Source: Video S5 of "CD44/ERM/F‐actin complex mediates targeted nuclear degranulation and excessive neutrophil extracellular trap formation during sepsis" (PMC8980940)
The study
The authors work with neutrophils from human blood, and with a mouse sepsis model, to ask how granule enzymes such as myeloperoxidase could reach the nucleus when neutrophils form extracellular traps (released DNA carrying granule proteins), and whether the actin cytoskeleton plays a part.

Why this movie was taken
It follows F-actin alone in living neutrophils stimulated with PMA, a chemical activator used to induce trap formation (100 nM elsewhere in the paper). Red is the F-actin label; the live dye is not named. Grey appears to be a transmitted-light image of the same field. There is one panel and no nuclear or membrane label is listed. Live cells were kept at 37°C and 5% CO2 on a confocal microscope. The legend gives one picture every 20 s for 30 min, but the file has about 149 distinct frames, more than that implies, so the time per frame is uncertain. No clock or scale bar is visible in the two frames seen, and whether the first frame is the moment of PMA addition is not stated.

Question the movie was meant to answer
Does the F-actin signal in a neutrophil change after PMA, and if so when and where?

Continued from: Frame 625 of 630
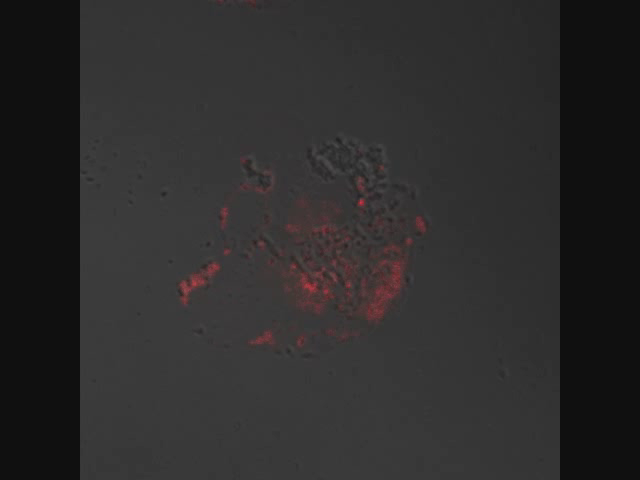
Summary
A neutrophil's actin cortex shapes the cell and drives ruffling. PMA bypasses receptors, activates protein kinase C and can lead to trap formation and lysis. This cell first ruffled, extended and withdrew one pseudopod (frames 1–111), then spread into a smooth, rounded form (by frame 189). Its footprint roughly doubled before rupture. F-actin label stayed almost undetectable, although active protrusion implies that filaments were present.

At frame 255, about 40% through the recording, granule-packed cytoplasm burst through the upper margin and a clear bleb formed opposite, with almost no label. By frame 261 the bright border was lost, probably because the membrane failed, and label appeared as marginal puncta. It brightened steeply, then strengthened inside (frames 265–303), while an apron and blister pushed outward. Total label peaked near frame 315 and then fell by about 60%, leaving grainy patches, a marginal band and a dense apron strip at frame 625. From frame 321 a gap opened in the wall around the upper granule-poor area. Minutes are uncertain: 30 min across the file puts rupture near 12–13 min, but the legend's 20 s per picture would put it later. In other work with 100 nM PMA, membrane rupture came at about 116 min (PMC6138659), so this cell may have been stimulated well before recording or have died by a faster route.

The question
Partly answered. The F-actin signal does change: faint specks (frame 1) give way to puncta at the margin (frame 261), then to bright clusters at the right and lower margins and in the granule mass (frame 303), followed by partial dispersal (frames 429 and 625). The rise follows the first visible breach (frame 255), not early spreading. The authors' legend calls it re-polymerisation at 10–15 min. The movie supports a signal rise around then if the file spans 30 min, but it does not show polymerisation, because dye entering a leaky cell could produce the rise. The paper's unstimulated cell (Movie S6) shows cortical label while intact, so the staining can mark an intact cortex; the near-absence here may mean little cortical F-actin before rupture, though settings may differ. Other PMA work saw F-actin become more prominent in the first 30 min, then diminish (PMC6138659). Haze over the probable nuclear lobes does not place actin inside them. One cell and an unknown time of PMA addition prevent attributing the change to PMA alone.

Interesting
The granule-poor, label-free space widens after rupture. Two ovals are sharply bounded at frame 265; later a gap opens in the upper wall (frames 321–483), a pocket opens at the upper lobe's left shoulder, and a clear area occupies the lower left (frames 429 and 625). In the paper's three-label movie (S1), the label-free area was a DAPI-positive nucleus that grew about eightfold, with F-actin puncta around it. Swelling chromatin is therefore plausible here, but drained cytoplasm or recoiling membrane could also explain it; confidence in the widening is moderate, in its cause low. A DNA dye and a lamin label would separate them.

Some membrane apparently stays closed after rupture. Rounded blisters persist with labelled borders (frames 429 and 625), perhaps resealed or detached pockets; confidence is moderate. A membrane label with two sizes of fluorescent dextran would test whether they are sealed.

Label survives unevenly. A punctum at the base of the granule heap brightens while most dim (frames 321–429), the apron's label is packed into a strip by frame 625, and the granule heap stays mostly unlabelled. Uniform bleaching cannot explain this; folding, clumping or local protection of actin remnants might. Confidence is moderate. Genetically encoded actin labelling in neutrophil-like cells, with latrunculin or jasplakinolide and a permeability dye, would distinguish filament change from dye access.

